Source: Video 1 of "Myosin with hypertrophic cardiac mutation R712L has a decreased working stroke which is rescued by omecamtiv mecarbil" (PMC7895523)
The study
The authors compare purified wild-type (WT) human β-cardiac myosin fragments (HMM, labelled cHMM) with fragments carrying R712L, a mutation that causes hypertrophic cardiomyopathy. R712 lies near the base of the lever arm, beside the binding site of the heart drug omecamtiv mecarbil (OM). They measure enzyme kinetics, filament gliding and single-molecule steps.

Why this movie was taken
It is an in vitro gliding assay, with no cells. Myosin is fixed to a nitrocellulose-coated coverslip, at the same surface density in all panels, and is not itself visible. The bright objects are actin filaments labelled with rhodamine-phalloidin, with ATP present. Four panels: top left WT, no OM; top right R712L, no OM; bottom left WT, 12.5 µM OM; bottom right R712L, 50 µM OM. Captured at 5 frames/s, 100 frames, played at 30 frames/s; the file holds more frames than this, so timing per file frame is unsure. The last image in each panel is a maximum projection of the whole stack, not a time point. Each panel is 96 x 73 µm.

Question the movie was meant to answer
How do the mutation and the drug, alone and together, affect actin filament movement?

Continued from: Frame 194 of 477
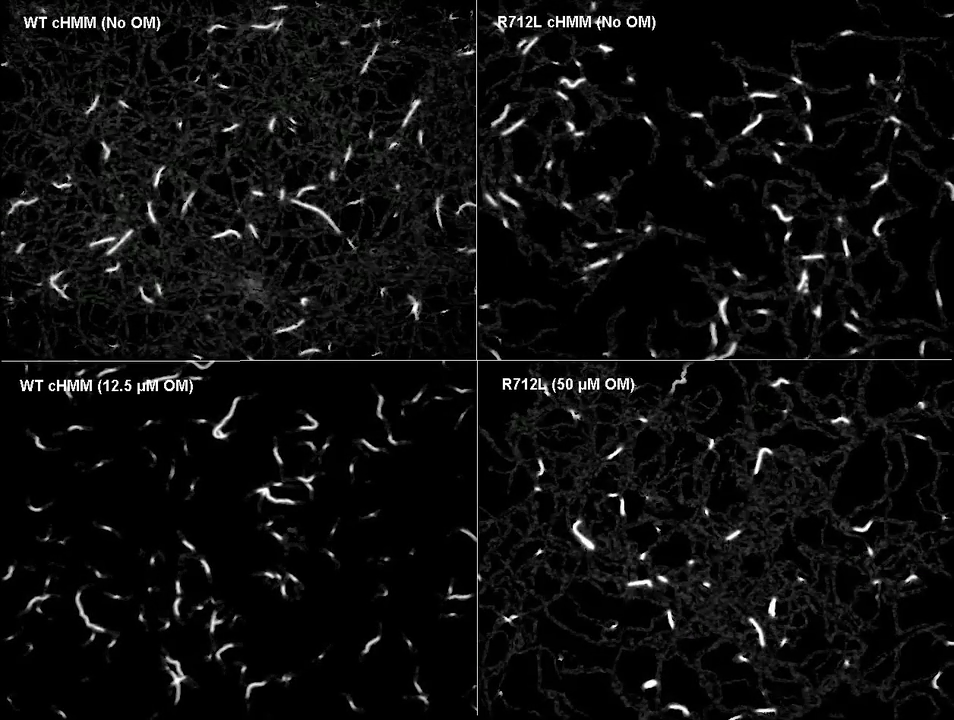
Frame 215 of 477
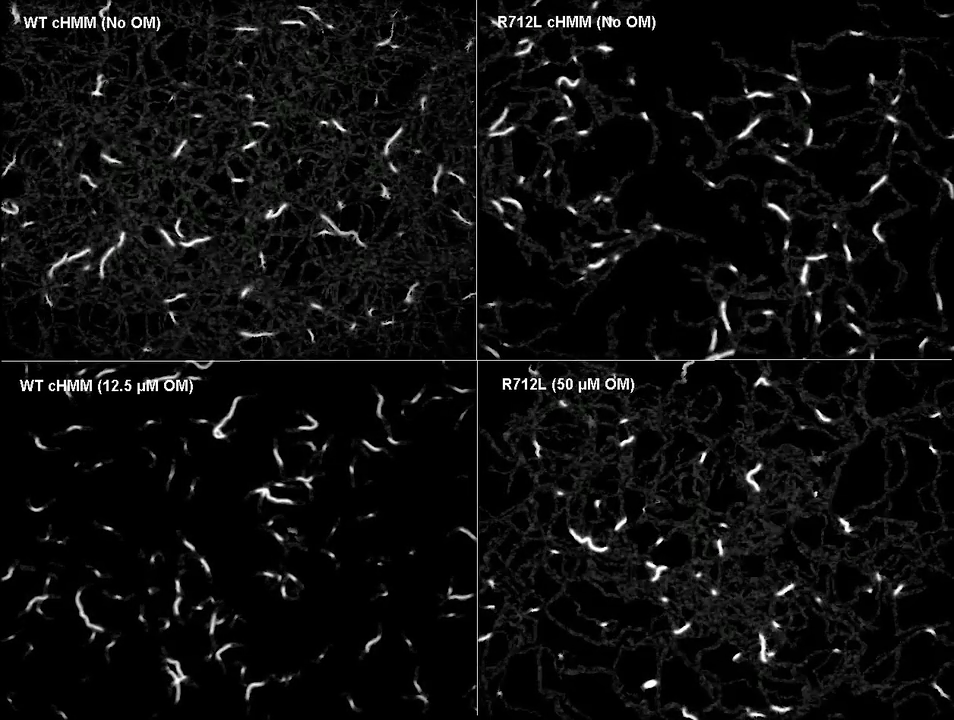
Wild-type heads show what happens when two fronts meet. The longest filament's rear advances about 6 µm, but its leading end gains little ground and becomes wavy, while a short filament coming the other way meets that front and runs back past it, standing out like a side limb. The tip was probably held or deflected while heads behind kept stroking. Elsewhere, two arcs meet as a U, flatten into a T and then part, and two parallel filaments tangle with a short hook before moving apart. These are again passing encounters rather than lasting links.

R712L heads move most filaments about 0.9 µm along their paths, straightening one S-shaped filament. Wild-type myosin with OM remains nearly still.

R712L with OM slides an L-shaped filament a few micrometres and bends it into a sharp zigzag, while another follows its front around a corner. This strengthens the earlier inference that rescued heads push hard enough to bend actin. The compact filament near the lower edge is still held.

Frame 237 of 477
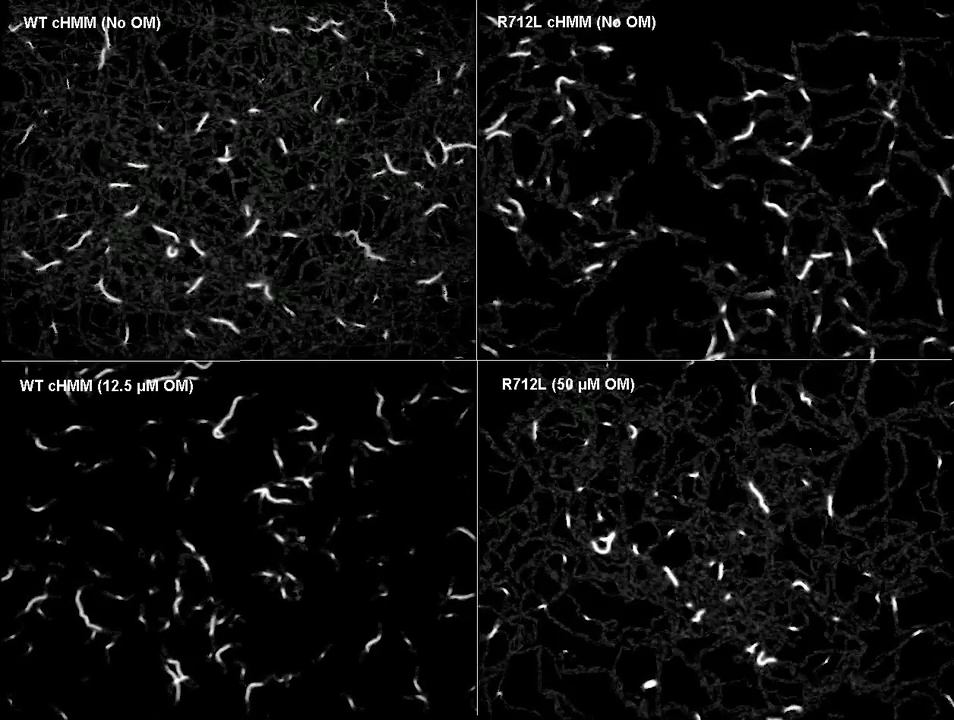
Wild-type heads keep several filaments moving through a brief tangle, each under its own propulsion. An arc and its shorter neighbours crowd into a three-pronged zigzag, which then parts into two fairly straight filaments and a tight ring about 2 µm across. The ring probably formed when a short filament's tip was turned or held while heads behind kept stroking. The short filament that passed the longest one's front now glides clear of it. The long filament itself stays wavy and advances only about 4 µm, as if parts of it were still held.

R712L heads move most filaments about a micrometre, and a blurred filament appears over previously empty surface, probably arriving from solution. Wild-type myosin with OM shifts actin by only about 0.3 µm.

R712L with OM draws the sharp zigzag out into a nearly straight filament as it slides, while a broad U curls into a tight hook, so actin is both straightened and bent by effective strokes. The compact filament near the lower edge remains held.

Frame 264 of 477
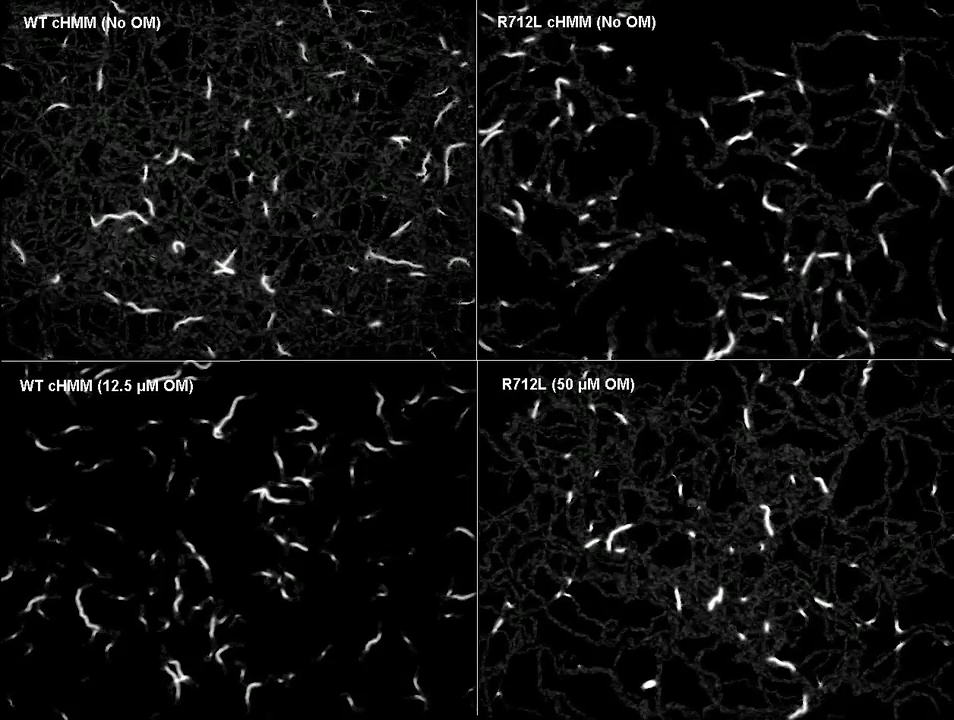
Wild-type heads pull the long wavy filament out of its hold. It slides about 6–8 µm and its kinks draw out almost straight, supporting the idea that a restrained front had let heads behind push it into waves. The small ring does not leave but opens and turns almost in place, probably because its tip keeps being steered along its own curved path, or because one point is pinned. Three other filaments converge into a star, showing how crowded encounters form.

R712L heads advance most filaments about 1.2 µm. The newly arrived, blurred filament sharpens, as expected when heads capture it along its length and hold it close to the surface. Wild-type myosin with OM moves actin only about 0.4 µm.

R712L with OM unfolds the hooked filament into a broad arc, straightens another hook as it advances, and bends a straight filament into an S over about 5 µm. The compact filament near the lower edge remains held.

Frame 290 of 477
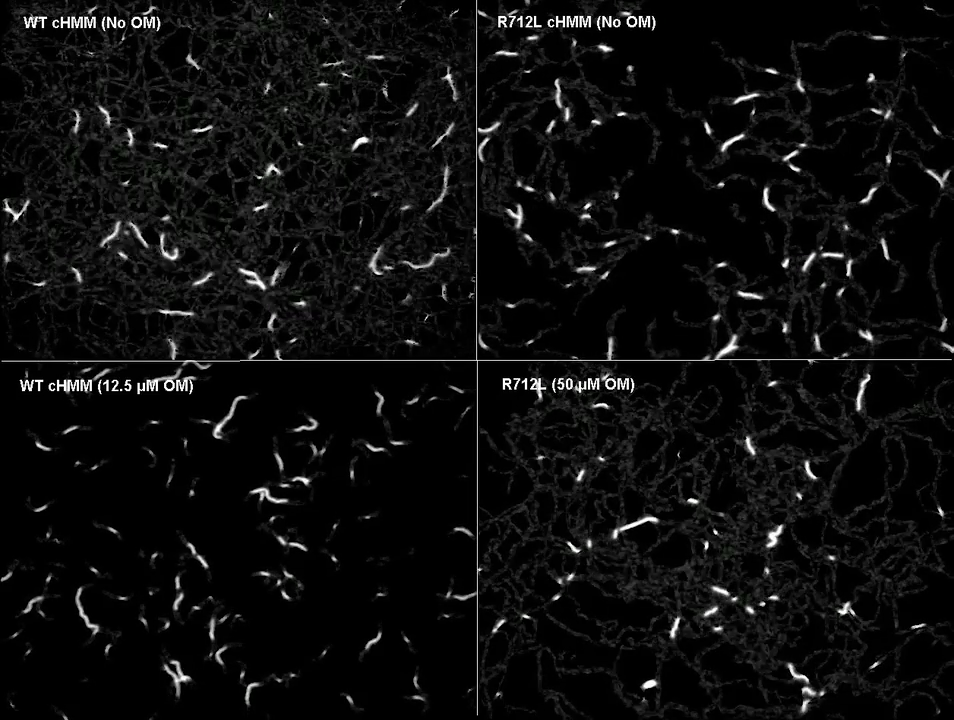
Wild-type heads again turn crowding into brief encounters. The star narrows, forms an eye-shaped loop, then opens into a V, as overlapping filaments keep sliding on different courses. The formerly wavy filament's region forms an X, then an inverted V that parts. The ring keeps uncurling, then a filament sliding in from beside it leaves one larger hook, probably from overlap. The longest filament runs on about 7 µm, its front turning while a shorter one meets its rear, making a false sharp corner.

R712L heads carry most filaments about 1.2 µm along their paths, one hook relaxing on the way. Wild-type myosin with OM moves actin only about 0.4 µm.

R712L with OM gives the clearest buckling so far: an upright filament straightens, advances about 4 µm, then folds into a tight zigzag, probably because its front was caught while heads behind kept stroking. The broad arc straightens as it slides, and a cluster disperses into separate filaments. The compact filament near the lower edge remains held.

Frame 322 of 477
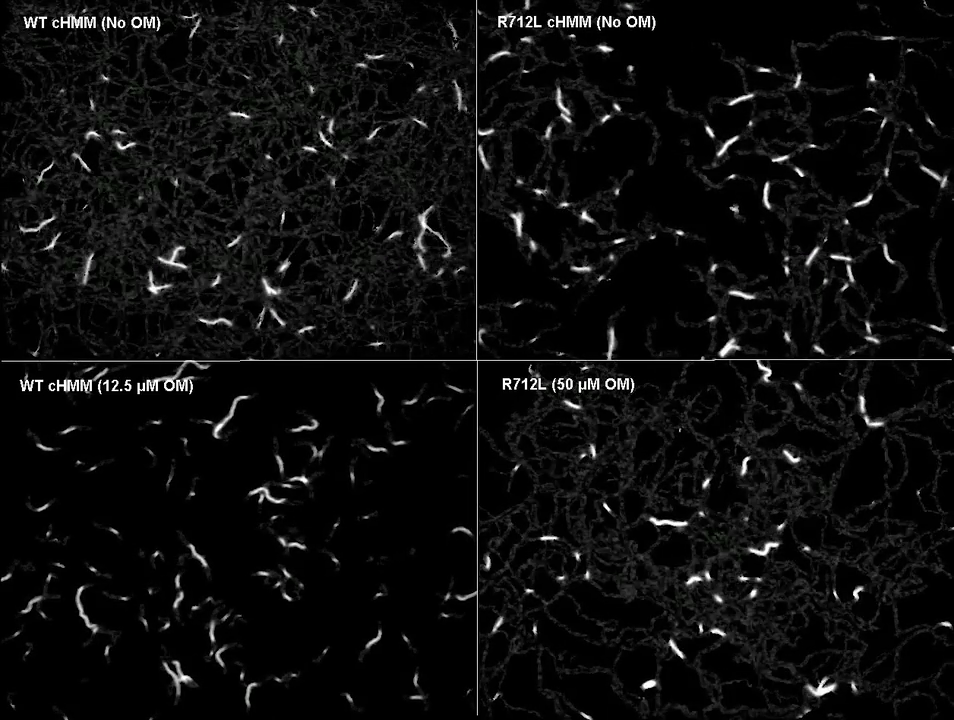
Wild-type heads now separate the hook from its overlapping partner. It splits into two small arcs, and one curls again into a nearly closed ring while the other filament slides past beneath it. This supports the overlap reading and suggests the ring's tip is still steered in a tight circle. The longest filament turns its front and heads back toward another long filament gliding in from the opposite side; their fronts cross and together outline a tall, closed loop. A nearby group lines up, crosses and splays apart.

R712L heads glide most filaments about 1.4 µm over this longer interval; one hook straightens and one filament slides about 2–3 µm into a corner beside its neighbour. Wild-type myosin with OM creeps about 0.4 µm.

R712L with OM partly draws out the tight zigzag into a step, as expected if its front regained a path. A straight filament bows, then straightens as it advances about 6 µm, and an upright one turns a corner at its lower end. The compact filament remains held.

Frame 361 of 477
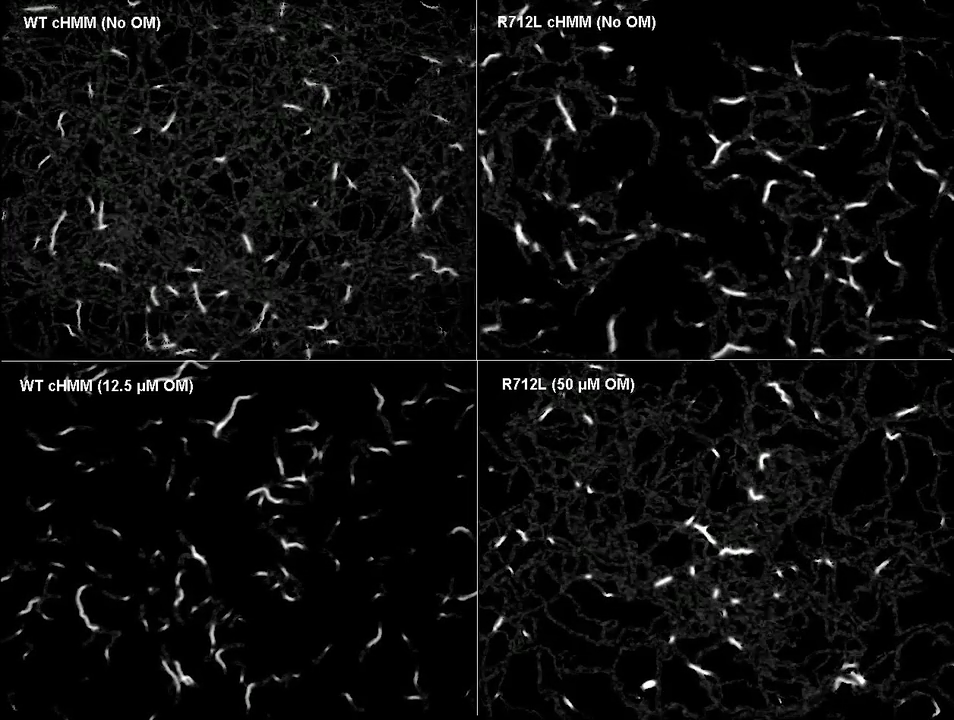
Wild-type heads now pull the tall loop apart. Its sides draw together, slide past each other and leave one long upright filament and a separate wavy one, confirming that the fronts had crossed rather than joined. The hook's neighbourhood likewise disperses: an arched filament runs out of its bend and straightens, and a crowded group resolves into several short filaments.

R712L heads carry most filaments nearly 2 µm over this longer interval, with a bent filament drawing out straight and two neighbours meeting as a Y. Wild-type myosin with OM creeps about half a micrometre.

R712L with OM draws the former zigzag out almost straight while moving it about 6 µm, so its caught front has evidently regained a path. A second filament slides toward it from the opposite direction, bowing on the way, until they lie nearly end to end; rescued motors therefore also drive neighbours in opposite directions, probably following each filament's polarity. An L-shaped filament rounds its corner and straightens. Another group crumples into a zigzag, from buckling or overlap, while the compact filament remains held.

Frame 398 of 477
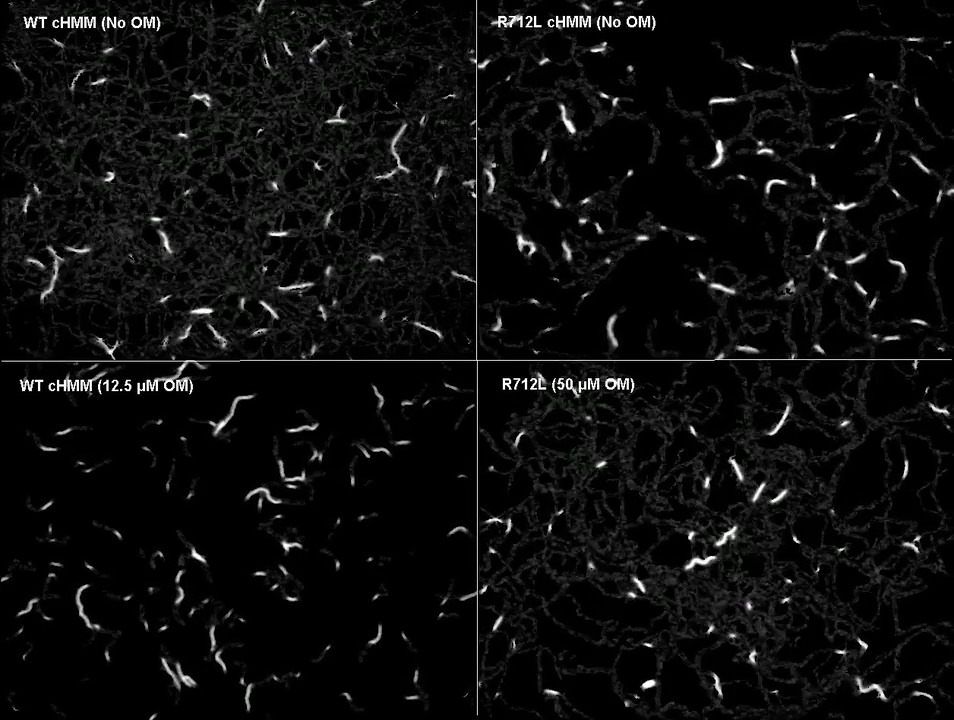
Wild-type heads keep steering actin by its leading tip. A leaning filament near the lower edge turns a corner until it lies almost flat, its rear following over about 9 µm. The long upright filament kinks as another meets its lower end, and a crossed group forms at the left, both probably passing encounters.

R712L heads move most filaments about 1.7 µm. The Y folds into one bent outline, probably as its partners overlap, and a nearby filament hooks as its front goes around a corner. Wild-type myosin with OM creeps about half a micrometre.

R712L with OM settles the end-to-end meeting. One filament folds into a sharp V against its oncoming partner, then straightens as they slide past and exchange sides. Neither reverses, which strengthens the view that rescued heads follow each filament's polarity and push through contact. The crumpled group spreads into a wavy filament and separate pieces, favouring overlap, at least in part, over simple buckling. The compact filament remains held.

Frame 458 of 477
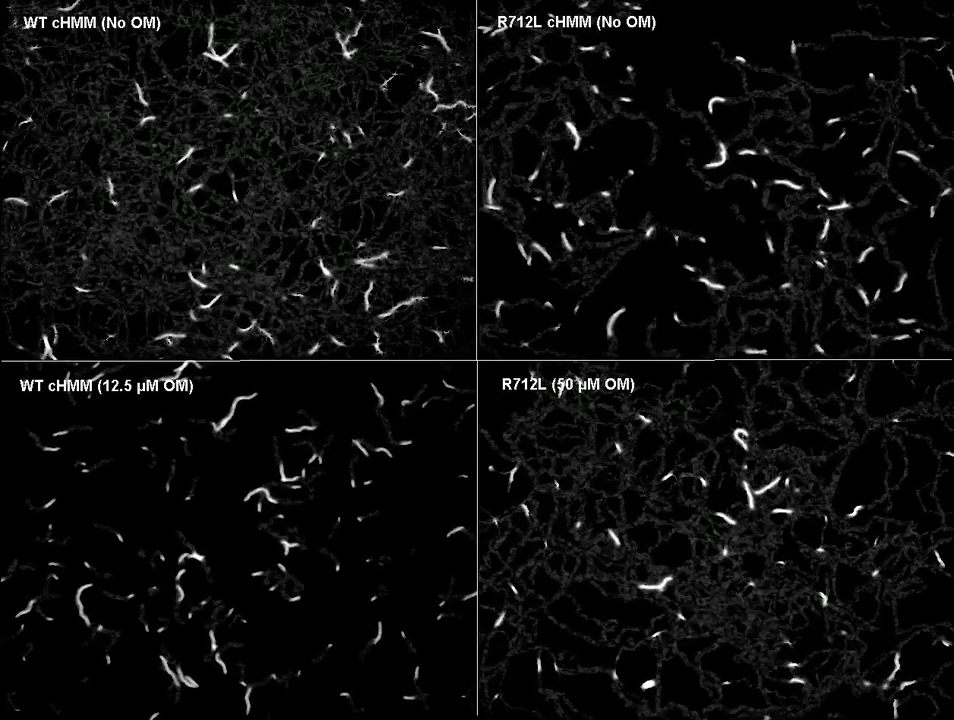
Wild-type heads again push filaments through a crowded crossing. The long upright filament bows, leans over and runs to the side edge of the field, where it meets others in a branched, then star-like group that is already loosening. Near the lower edge, two filaments converge end to end so that they look like one arch, compact into an X, then part as an upright and a slanted filament. That is another encounter, without lasting linkage.

R712L heads glide most filaments about 2 µm over this long interval; one hook straightens, and a straight filament becomes a hook as its leading end turns and its rear follows. Wild-type myosin with OM creeps a little under a micrometre.

R712L with OM steers an upright filament around a corner until it lies flat, then curls it into a nearly closed loop, probably because its tip was held or kept turning while heads behind stroked. The wavy filament straightens as it slides about 10 µm, then bends again. The compact filament stays held, an exception to a strong rescue.

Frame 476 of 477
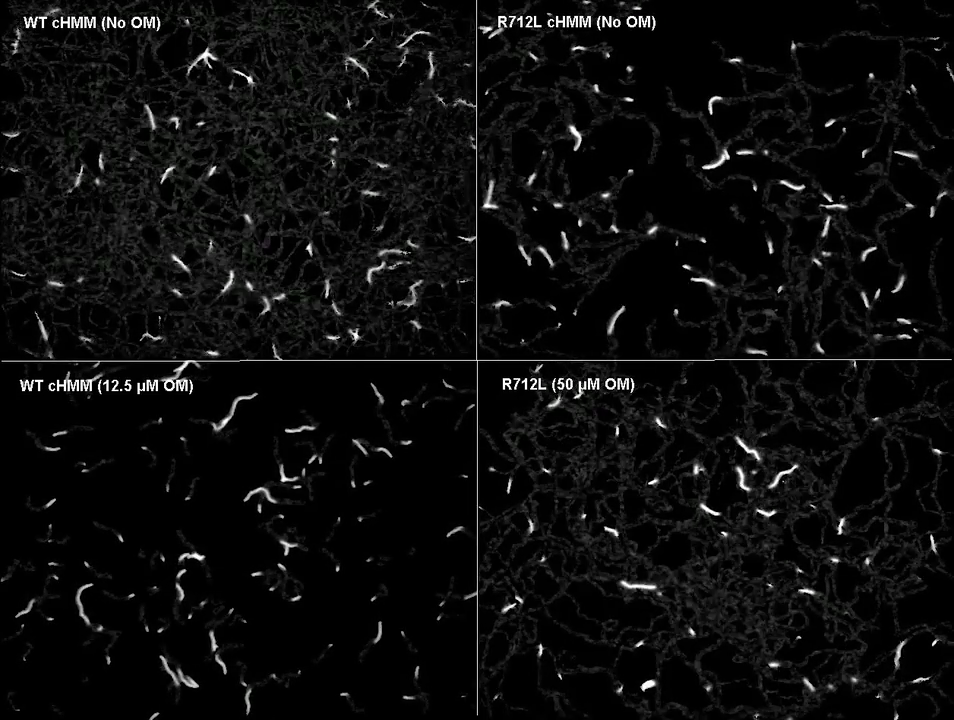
Wild-type heads keep actin moving through contacts to the end. An upright filament near the lower edge slides about 5 µm, meets a short filament and turns its leading end along it, while a slanted filament beside it crumples and then branches open, from buckling or overlap.

R712L heads advance most filaments only about 0.7 µm in this short interval, but such small, axial advances add up to slow, sustained gliding over the movie. Wild-type myosin with OM creeps about 0.2 µm, matching its short stubs.

R712L with OM runs its near-closed loop out almost straight, so that tip was not permanently held. A Y-shaped pair parts, and a bent filament straightens while sliding about 4 µm. The compact filament has shifted less than a micrometre in the whole movie.

Overall, OM brakes wild-type myosin but speeds the mutant, probably by restoring its lever swing. Single-molecule step and detachment measurements are needed to show that.

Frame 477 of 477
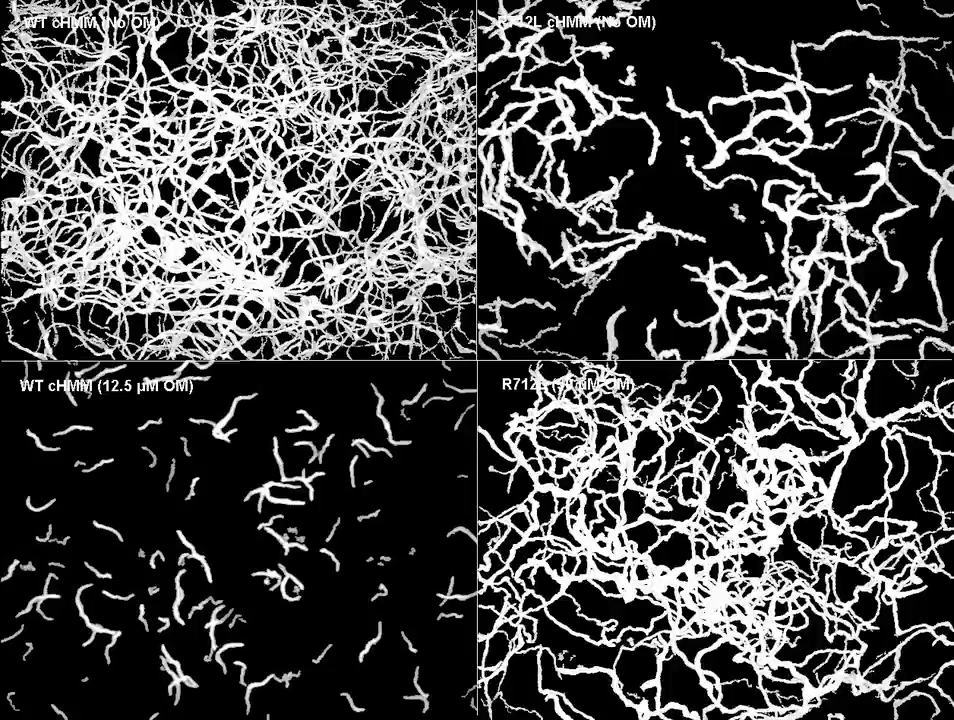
Myosin's work over the whole recording is now summed in one image, a maximum projection rather than a new moment, and it confirms that the faint trails were each condition's paths. Wild-type heads carried actin along long, overlapping tracks that cover about half the field. R712L heads left sparser, winding tracks over about a quarter of it, many clearly longer than a filament, so the mutant glides slowly but persistently. Their narrowness argues for axial, motor-driven travel over sideways drift.

OM confined wild-type filaments to short traces covering about 7%, yet nearly all of these filaments crept, typically 4–5 µm along their own axes over the whole movie. R712L with OM built an extensive looping network over about 40% of the field, matching strong but partial rescue. Track density also depends on filament number, so speed needs tracking. The opposite drug effects fit OM hindering the normal stroke while restoring lever coupling in R712L, though gliding cannot prove either mechanism.

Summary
Surface-bound β-cardiac myosin heads bind actin, swing their levers, then detach when ATP binds. The summed action of many heads pushes each filament along its own axis, and in all four conditions almost all movement is axial and keeps its direction.

By tracking, typical travel per 20 file frames was about 5.3 µm for wild type, 0.9 µm for R712L, 0.2 µm for wild type with OM and 3.2 µm for R712L with OM. The mutation thus slows gliding about six-fold, OM slows wild type about 25-fold, and OM brings R712L back to about 60% of wild-type speed. If each file frame is one captured frame (0.2 s), wild type glides at about 1.3 µm/s, close to the 1.5 µm/s reported for wild-type β-cardiac HMM on nitrocellulose (PMC12597268).

Filaments bent at held tips and slid past one another; lone-looking arches, loops and breaks mostly proved to be passing encounters. R712L with OM buckled a filament at frame 290.

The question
The movie answers the question clearly for movement, but not for mechanism. R712L alone slows gliding strongly, OM nearly stops wild-type gliding, and the two together restore fast movement in nearly every filament. Frames 23–94 show the differences directly, frames 290–398 show sustained rescue, and the projection at frame 477 compares the paths: a dense mesh, sparser tracks, short traces and an extensive network, respectively.

The OM doses differ, and the panels lack R712L at 12.5 µM and wild type at 50 µM. Restored lever swing is my favoured explanation, but faster detachment or fewer dragging heads could also contribute.

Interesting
1. Nearly all wild-type filaments with OM creep axially, about 4–5 µm over the movie. In single-molecule work, OM-bound heads barely stroked, while about 9% of events at 10 µM OM kept the full stroke (PMC6155018). A few drug-free heads may therefore be pulling against a brake. I am sure of the creep, but not its cause. Track filaments while varying OM dose and head density, and measure steps in an optical trap.

2. R712L paths wander more than wild-type paths: direction is less well kept over 5 µm of travel in R712L (correlation 0.70) and least in R712L with OM (0.64), against 0.79 for wild type. Fewer heads may capture the leading tip, letting it wander further. My confidence is moderate to low, since wild-type filaments are longer and crowded tracks are cut short. Measure path persistence for matched filament lengths across head densities.

3. One compact filament in R712L with OM shifts less than a micrometre in the whole movie, less than actin on OM-braked wild type, although another filament touches it and glides past around frames 50–75. Non-cycling heads, surface adhesion or damaged actin could hold it. Its immobility is clear, but its cause is a guess. Remove inactive heads by spinning them down with actin and ATP, or block them with unlabelled actin (PMC6494787), then count held filaments with and without OM.

